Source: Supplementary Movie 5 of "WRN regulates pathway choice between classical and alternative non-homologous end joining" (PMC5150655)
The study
The authors use end-joining reporters, laser microirradiation and other assays in human and mouse cells to test what WRN, the protein missing in Werner syndrome (WS), does in two forms of non-homologous end joining. CtIP is a protein involved in resection of broken DNA ends.

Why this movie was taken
It belongs to live imaging of CtIP in AG11395 fibroblasts from a WS patient, which lack their own WRN. Here the cell expresses both mCherry-WRN and GFP-CtIP; a companion movie shows GFP-CtIP in these WS cells. Breaks are made in a short track in the nucleus with a 435 nm laser on a spinning disk confocal microscope. Three panels: left mCherry-WRN (shown orange-yellow), middle GFP-CtIP (green), right merge. The white arrow probably marks the laser-targeted site (not stated). The printed clock runs from about -7 s to 303 s; zero is presumably the laser hit. About 48 distinct images, so roughly 6 to 7 s apart. Scale bar 6 µm.

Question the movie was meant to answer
In a WS cell given back WRN, does GFP-CtIP change at the laser site, when and how much, and what does mCherry-WRN do there?

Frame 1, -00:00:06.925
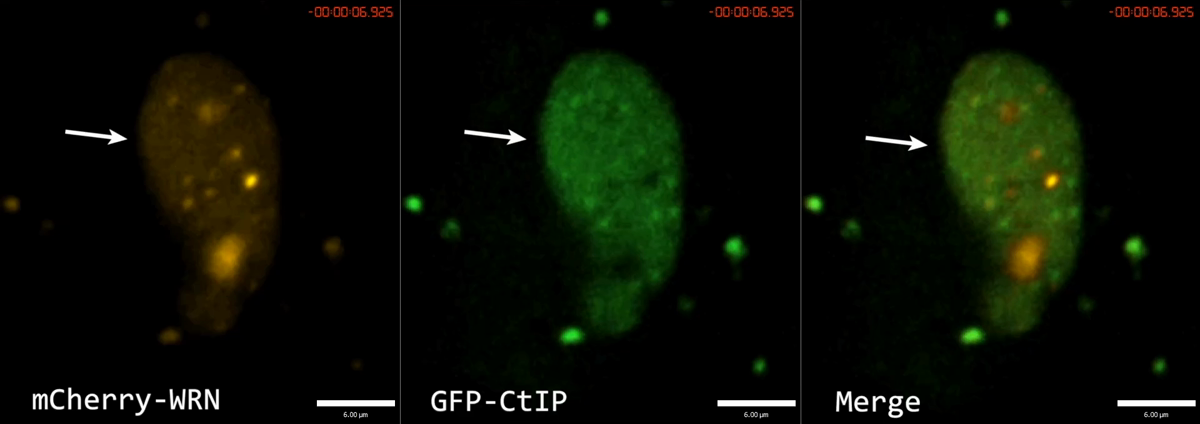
This is the nucleus of a Werner syndrome fibroblast before damage, with its missing WRN replaced by mCherry-WRN. WRN is a RecQ helicase that also carries a 3′–5′ exonuclease. In undamaged human cells much of it is stored in nucleoli, and it moves to DNA when breaks form (PMC3927811). At a break, Ku normally caps the ends for classical end joining. Alternatively, CtIP works with MRE11–RAD50–NBS1 to start resection, which exposes the single strands used by alternative end joining and homologous recombination. The laser will test whether CtIP reaches fresh breaks when WRN is present.

For now neither protein marks a track beside the arrow, so the nucleus is at its baseline. mCherry-WRN is spread thinly through the nucleoplasm but concentrated in one large body near the narrow end, probably a nucleolus because GFP-CtIP is dimmer there. The brightest small WRN focus also sits in a GFP-CtIP gap, at about half the signal around it, so it is probably a small nucleolus too rather than an existing repair site. The weaker foci could be small nucleoli, PML bodies or overexpression clusters. GFP-CtIP fills the rest of the nucleoplasm almost evenly, with faint grains, as expected of a mostly mobile pool available for recruitment. The spots outside the nucleus, most visible in the GFP channel, are probably cytoplasmic aggregates or autofluorescent lysosomes rather than repair sites.

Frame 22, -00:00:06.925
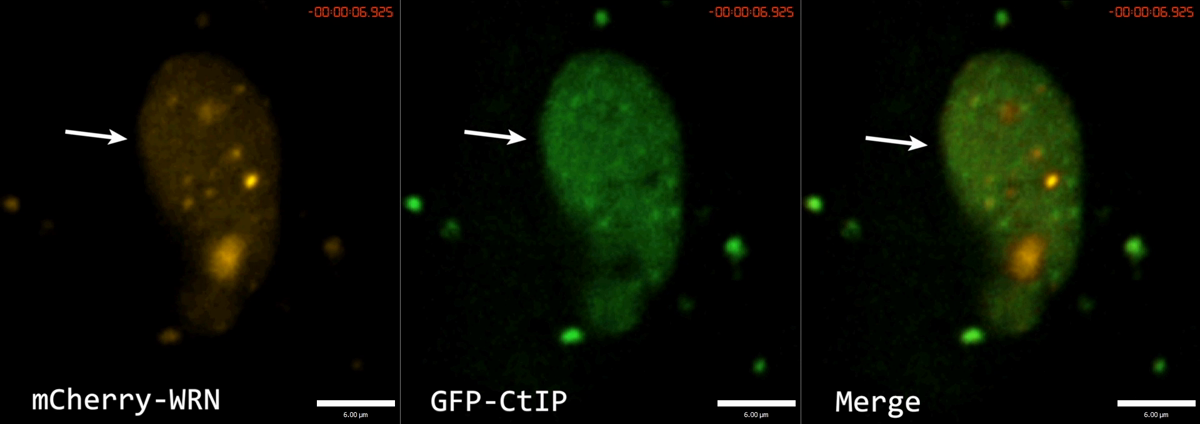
The nucleus is still undamaged, and no biological time has passed: the clock stays at -6.925 s and the same pre-laser image is being held. The unchanged WRN foci and even GFP-CtIP therefore cannot show that these pools are stable. Both proteins could be exchanging rapidly within them, and a single time point would not reveal it.

The baseline does set up the test. The nucleoplasm beside the arrow has no prominent WRN focus, and the large, probably nucleolar WRN store and the brightest focus lie well away from it. If a track forms there, its WRN would have to arrive from the diffuse nucleoplasmic pool or be released from those stores. CtIP already surrounds the site at nucleoplasmic level, so recruitment would have to show as local enrichment above that level.

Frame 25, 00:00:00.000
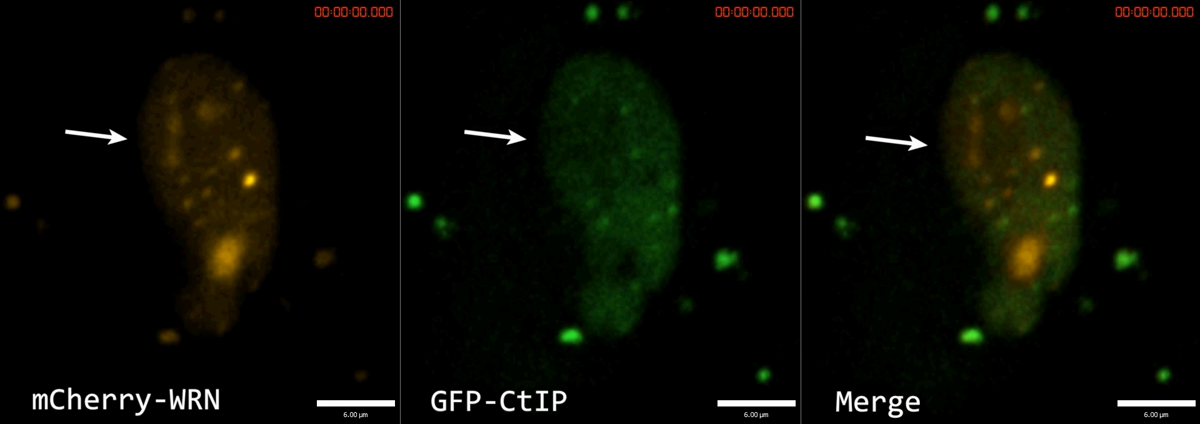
WRN has already gathered on the damaged chromatin: mCherry-WRN now forms a thin, beaded track beside the arrow, about twice as bright as the nucleoplasm flanking it, where there was only diffuse signal one image earlier. Zero therefore probably marks an image just after the hit, and the first WRN arrived within about 7 s. The nucleoplasm next to the track has lost about 40% of its WRN signal, whereas the nucleolus-like body and brightest focus have lost only about 5%. That fits supply from the nearby nucleoplasm, although laser bleaching of mCherry would also dim it. In other work, GFP-WRN reached laser breaks within a second (PMC3927811). Its recruitment needed the HRDC domain but not Ku80 or PARP1 (PMC7947261), so WRN may bind damaged DNA fairly directly; partners are not seen here.

GFP-CtIP shows no track. Its signal falls by about 70% at the site and by nearly half over the whole nucleus, while the cytoplasmic spots stay bright. The 435 nm laser probably bleached GFP or switched it into a dark state, and mobile CtIP began mixing before the image was taken, leaving a gradient toward the far side and narrow end. This dimming is not evidence that CtIP left the breaks, and it could hide weak early recruitment.

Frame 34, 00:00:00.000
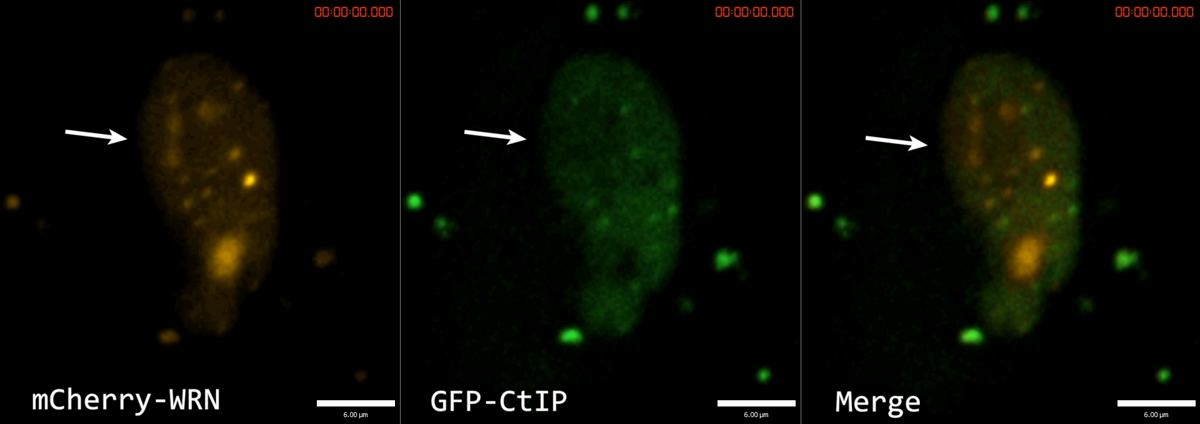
The cell has not moved on: the clock still reads zero and the same image is being held, so WRN's unchanged track says nothing about whether the bound protein is stable or still accumulating.

The held image does show that WRN is unevenly loaded along the damage, with two denser patches joined by a fainter stretch. Breaks may be more frequent there, or the chromatin may be denser or more accessible; the movie does not separate these. The track is still much dimmer than WRN's nucleolus-like store, so only a small part of the nuclear WRN has probably been engaged so far.

GFP-CtIP still shows no line matching the WRN track. Because bleached and unbleached CtIP will keep mixing, a broad recovery on the targeted side would mean only diffusion. Recruitment would need a narrow CtIP line along the WRN track, brighter than the nucleoplasm on either side.

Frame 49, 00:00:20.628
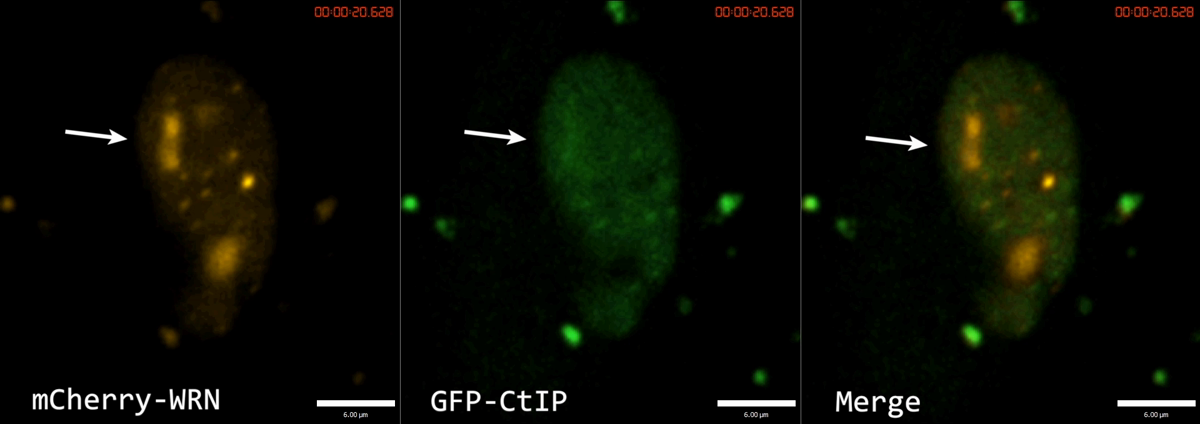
WRN has kept loading onto the damaged chromatin: within about 20 s the faint beaded track has become a dense band, its two patches now as bright as the nucleolus-like store. It stays narrow, about 1.2 µm across, so WRN is being held near the original breaks rather than spreading far along the chromatin. WRN signal summed over the nucleus hardly changes while the track more than doubles, which fits redistribution. The large store dims by about 13% and the brightest focus by about 6%, while the nucleoplasm farther away falls little. Both stores and nucleoplasm may therefore contribute, although bleaching or focus could also dim them.

CtIP is beginning to gather at the same place. GFP-CtIP has returned to the targeted side, while the far side and narrow end have lost signal, so mobile CtIP is redistributing through the nucleus. Mixing should only level the gradient, yet the WRN track is now about 1.4 times brighter in GFP than the nucleoplasm immediately on either side, where there was no excess before or just after the hit. The zone is hazy and still blends into its surroundings by eye, but its crest lies on the WRN track, so early CtIP retention is likely. WRN's accumulation is far stronger.

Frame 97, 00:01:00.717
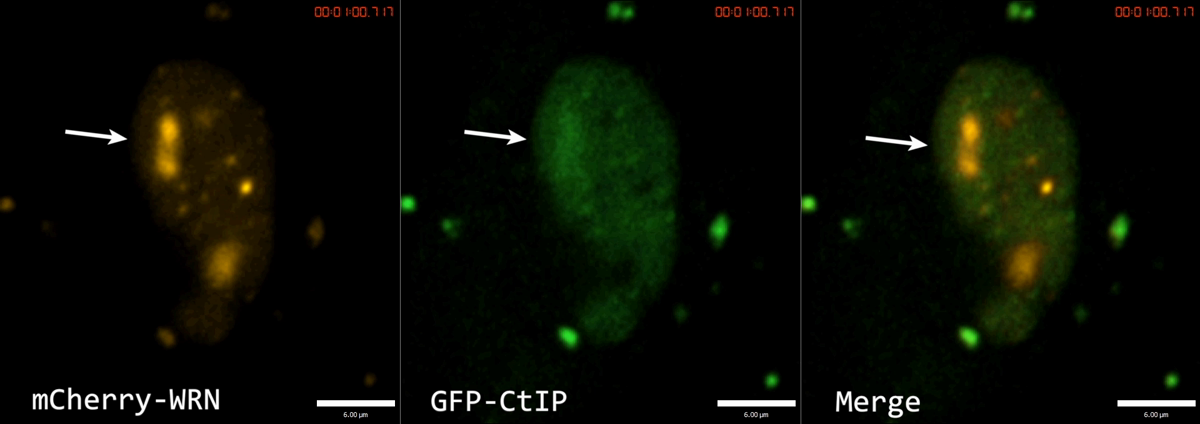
WRN is still accumulating at the breaks, more slowly than in the first 20 s: its excess over the flanking nucleoplasm grows by about 40% over these 40 s. The track now clearly outshines the nucleolus-like store, with the two dense patches gaining most and the fainter stretch between them persisting. Binding therefore still outpaces release, and WRN stays largely confined to the original damage. Neither the large store nor the nucleoplasm loses more signal in this interval, so the source of the added WRN cannot be read from the frame.

CtIP is held around the same chromatin but has gained little contrast. GFP-CtIP forms a hazy, elongated zone along the WRN track that stays about 1.4–1.5 times as bright as its flanks, because zone and neighbouring nucleoplasm brighten together. Total nuclear GFP signal also climbs, which mixing within the nucleus cannot produce. Some laser-darkened GFP may be recovering, since GFP can switch reversibly into a dark state (PMC4169462), or CtIP may be entering the focal plane. The persistent excess over the flanks is the better sign of retention. Bleed-through from mCherry cannot explain it, because WRN's brightest focus and large store are both darker in GFP than their surroundings. The zone is somewhat broader than the WRN track, so CtIP may be binding weakly or exchanging quickly across surrounding chromatin. WRN's presence has not abolished CtIP enrichment, but whether it limits it requires the companion cell.

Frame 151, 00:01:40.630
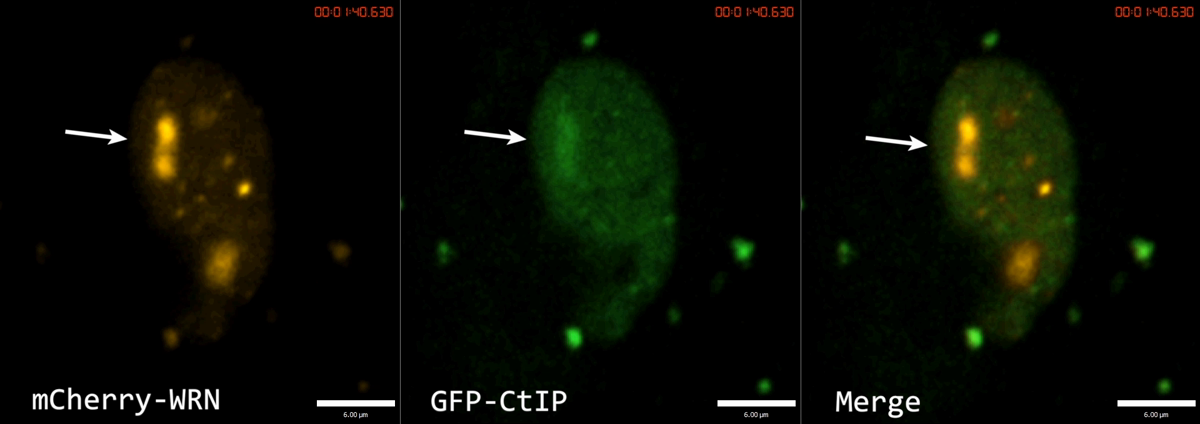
CtIP enrichment along the damage is now plain. The broad GFP-CtIP zone resolves over these 40 s into a faint, narrower streak lying along the WRN track, about 1.6 times as bright as the nucleoplasm on either side. This meets the test set earlier, because diffusion after bleaching would not build such a line. CtIP probably binds break-associated complexes such as MRE11–RAD50–NBS1, but the streak does not show that resection has begun. It runs fairly evenly along the track and does not yet repeat WRN's two patches, so CtIP is not simply following local WRN density.

WRN also keeps loading: its excess rises by about another 20%, in both patches and in the stretch between them, so binding still outpaces release. The upper patch remains the brighter one. CtIP accumulates far less above its background than WRN does, and the two build up side by side rather than one replacing the other. Their overlap at this resolution does not show that they share the same ends.

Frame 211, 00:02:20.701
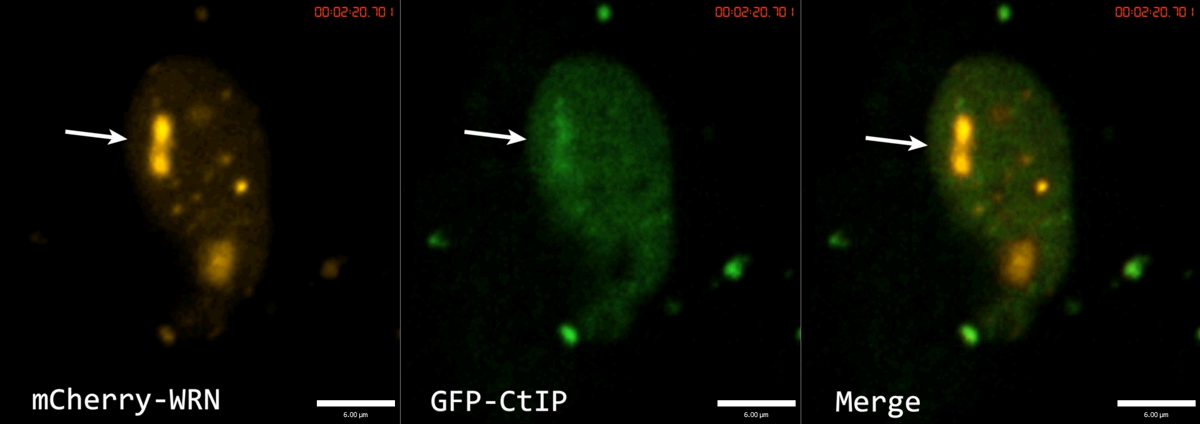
WRN is still being added to the breaks at a steady pace: both dense patches and the bridge between them brighten through the whole interval, and the track's excess rises by a further 20% or so. The lower patch is catching up with the upper, partly because the upper has reached the ceiling of the display. The track stays as narrow as before and the nucleolus-like store shows no loss, so binding still exceeds release on the original damage.

CtIP stays at the same chromatin but gains little. Its GFP line remains about 1.7 times as bright as its flanks, hardly more than before, against a nucleoplasm that is unchanged. The line is slightly thinner and grainier, and its brighter stretches begin to fall near WRN's two patches. CtIP may be concentrating on fewer sites, but noise or a small focus shift could produce this look. Its persistence over 40 s supports retention at the damage, probably with continual exchange. The added WRN has not displaced CtIP, and the small CtIP gain leaves open whether the amounts of the two proteins are linked.

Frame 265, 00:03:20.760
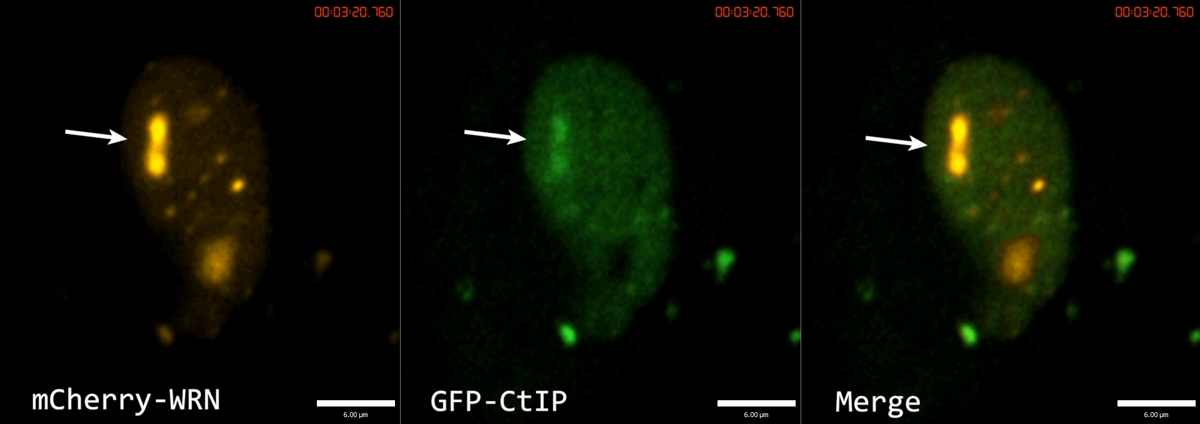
CtIP is now more clearly concentrated on the damaged chromatin. The thin, grainy GFP-CtIP line becomes a distinct streak about 1.8 times as bright as its flanks, with most of the gain in the first 20 s of this minute. What changes most afterwards is its pattern: two denser parts now coincide with WRN's two patches. The nucleoplasm around the streak keeps its brightness, so CtIP is being added at the breaks rather than merely standing out as a haze fades. The earlier graininess was therefore probably fluctuation rather than stalled recruitment.

WRN is still loading too. Both patches have reached the display ceiling and look equal, so their real levels can no longer be compared, but the bridge between them, still within range, brightens by about 20%. Binding therefore still exceeds release there. The shared two-patch pattern is not mCherry bleed-through, because WRN's brightest focus and its large store remain dark in GFP. The matching patches may simply reflect where breaks are densest. CtIP enrichment remains modest, and its presence still does not show that ends are being resected.

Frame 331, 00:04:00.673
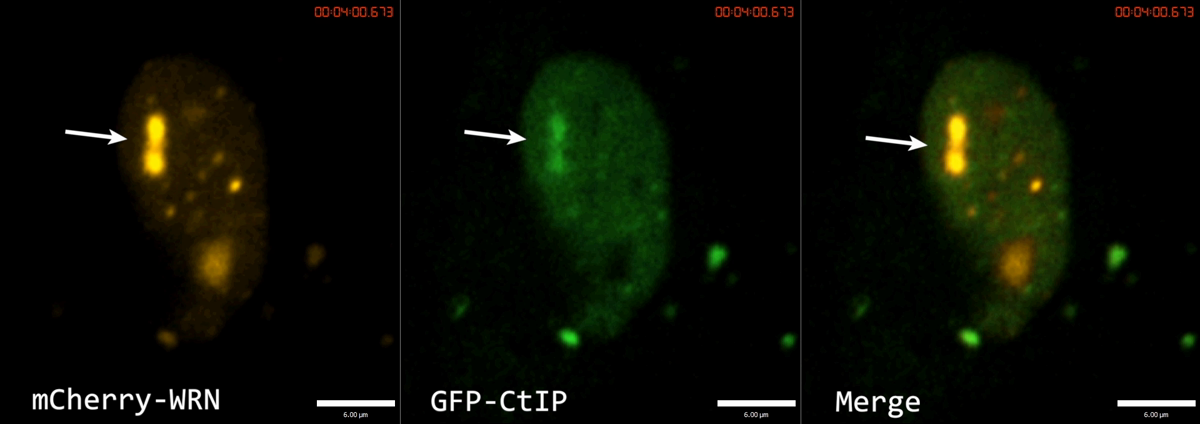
CtIP is still building up on the damaged chromatin, while WRN has nearly levelled off. Over these 40 s the GFP-CtIP streak rises from about 1.8 to 2.1 times its flanks, mostly in the first half, and stands out as two compact patches with a weaker waist that line up with WRN's two patches. The rest of the nucleoplasm stays well filled, so only a small share of CtIP is held at the breaks, probably with continual exchange.

WRN's patches remain at the display ceiling and cannot be judged, but the bridge between them gains only a few per cent, so binding and release now nearly balance there. CtIP rising while that stretch of WRN is almost steady suggests that CtIP's accumulation is not simply set by how much WRN is bound. WRN's sustained presence has not excluded CtIP, though whether it slows or limits CtIP cannot be judged from this cell alone.

The cytoplasmic spots shift relative to the nucleus and several appear in both channels, which favours autofluorescent lysosomes over CtIP aggregates.

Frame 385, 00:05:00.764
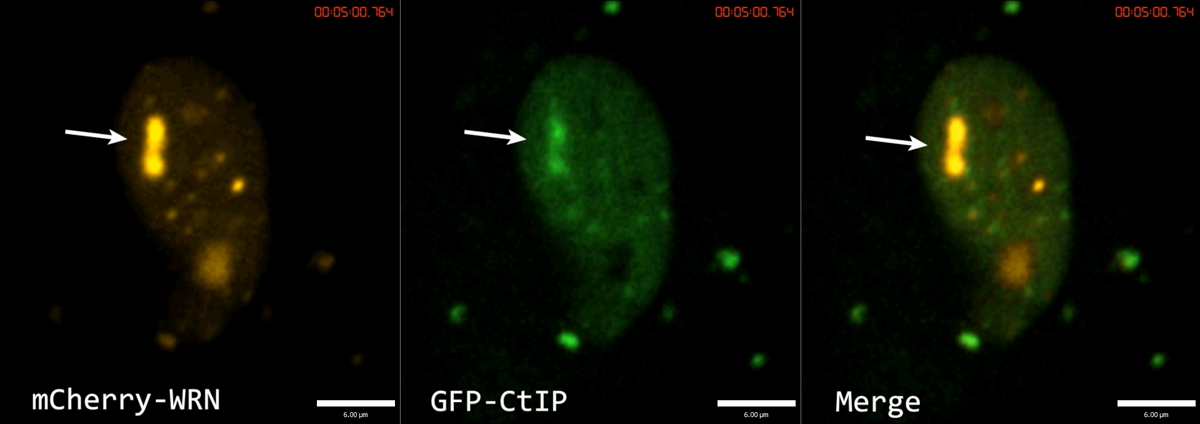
Both proteins are now held at the breaks in a near-steady state. The bridge between WRN's two patches gains only a few per cent over this last minute, so binding and release nearly balance; the patches themselves are at the display ceiling. The nucleolar store dims by about 10%, from slow release of WRN or a small focus change. The GFP-CtIP streak makes a further small gain, to about 2.2 times its flanks, mostly in the first 20 s, and then holds. The nucleoplasm around it does not dim, so this is real accumulation rather than bleaching of the background.

Over five minutes, WRN loads within seconds and strongly. CtIP becomes detectable on the same track by 20 s, becomes an obvious line by about 100 s and goes on rising to about 260 s, but stays modest. WRN therefore does not exclude CtIP from damaged chromatin. It may restrain it: in the companion WS cell, which shows no mCherry-WRN, GFP-CtIP starts similarly but exceeds five times its flanks. That comparison is one cell each, with expression and laser dose not known to match. Neither protein visibly leaves the track, so nothing here shows that repair is complete.

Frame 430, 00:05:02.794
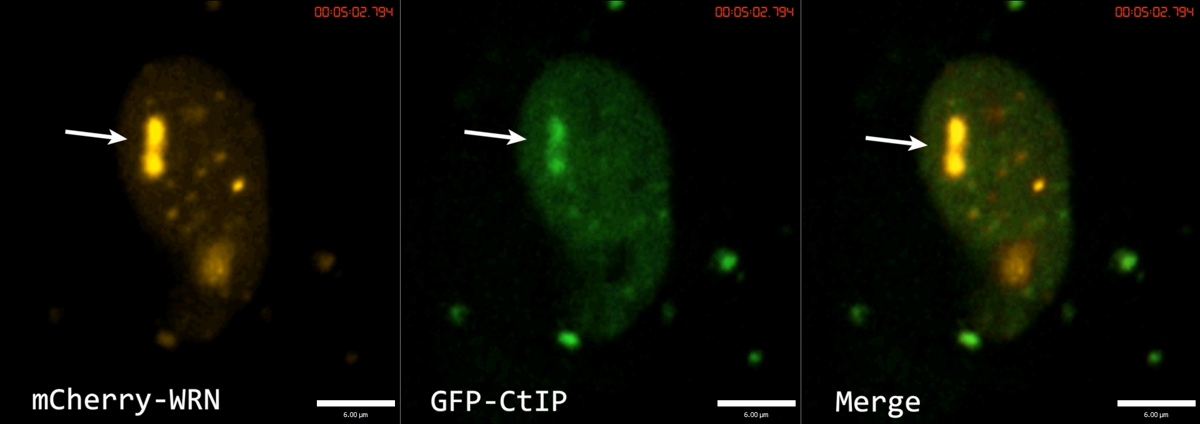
The repair proteins do not measurably change in these last two seconds. mCherry-WRN stays packed in its two patches and its nucleolar store is still present, while GFP-CtIP keeps its weaker streak along the same damaged chromatin. Any change in the waist between the patches is within the fluctuation seen from image to image, so it does not show loss of protein or chromatin compaction.

The cell therefore ends the movie with both proteins still engaged at the breaks. Steady brightness does not mean the same molecules stay bound, since individual WRN and CtIP molecules may be exchanging with the nucleoplasm; photobleaching recovery on the track would test that. The CtIP streak is not mCherry leaking into the GFP channel: WRN's brightest focus and its nucleolar store are both still darker in GFP than the nucleoplasm around them.

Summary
Laser damage in this WRN-restored Werner fibroblast draws in two repair proteins, one strongly and one modestly. Before damage (-6.9 s), mCherry-WRN is concentrated in a probable nucleolus and smaller foci, with a thin nucleoplasmic pool, while GFP-CtIP fills the nucleoplasm. By 0 s WRN has gathered in a thin, beaded track. CtIP shows no track, and nuclear GFP has fallen by about half, most at the target, probably by bleaching or reversible darkening. By 20 s WRN forms a dense band and CtIP is already about 1.4 times as bright on the track as beside it, as a hazy zone. By 101 s that zone is a faint streak (1.6 times). WRN goes on loading until about 200 s, with its patches clipped by the display from about 120 s. CtIP rises to about 2.2 times by 260 s and then holds, in two patches that match WRN's from about 200 s. At 303 s both remain. WRN, a helicase and exonuclease, and CtIP, which promotes resection, are therefore held on the same damaged chromatin. The movie shows neither enzyme activity nor completed repair.

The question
Yes: GFP-CtIP accumulates at the laser site with WRN present, but modestly. It has no track at 0 s, a measurable excess at 20–61 s (1.4–1.5 times its flanks), a line by 101 s, and about 2.2 times from 260 s. mCherry-WRN arrives by 0 s, loads strongly for over two minutes and stays. Bleed-through is not the cause, because WRN's brightest focus and nucleolar store are dark in GFP. In the companion WS cell, which shows no mCherry-WRN, GFP-CtIP starts alike (about 1.3 times at 21 s, 1.8 at 61 s) but then pulls ahead, to 2.5 at 81 s and over five from about 180 s, where its display clips. So WRN does not block CtIP's arrival, and the pair is consistent with WRN limiting its later build-up. A review credits WRN with limiting MRE11 and CtIP recruitment, especially in G1 (PMC7947261), but it cites this study, so that is not independent support. One cell of each kind, with cell-cycle stage, expression and laser dose unknown, cannot establish it; many matched cells would. GFP darkening also hides any CtIP at 0 s.

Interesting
First, the probable nucleolar WRN store dims by about 15–20% from its pre-damage level by 20–40 s, partly recovers, and dims again at the end, while the track loads. WRN beside the track also falls by about 40% at 0 s. Local nucleoplasm may supply the first WRN and nucleoli some of the rest, but bleaching and focus could give the same changes, so confidence is low. Photoactivating nucleolar WRN before damage would trace it.

Second, the two cells separate only after about a minute. If that holds, WRN would act on CtIP's later amplification rather than its first arrival, perhaps through how much MRE11–RAD50–NBS1 or resected DNA is available. Confidence is low to moderate with one cell each. Matched cells with helicase-dead, exonuclease-dead and wild-type WRN, staged by cell cycle, would test it.

Third, CtIP's streak is even along the track at first and takes on WRN's two patches only from about 140–200 s, although WRN shows them from 0 s. Break density or chromatin accessibility may set where both finally concentrate. The shared final pattern is clear; its cause is not. A DNA marker and γH2AX or Ku imaging with varied laser tracks would separate these.

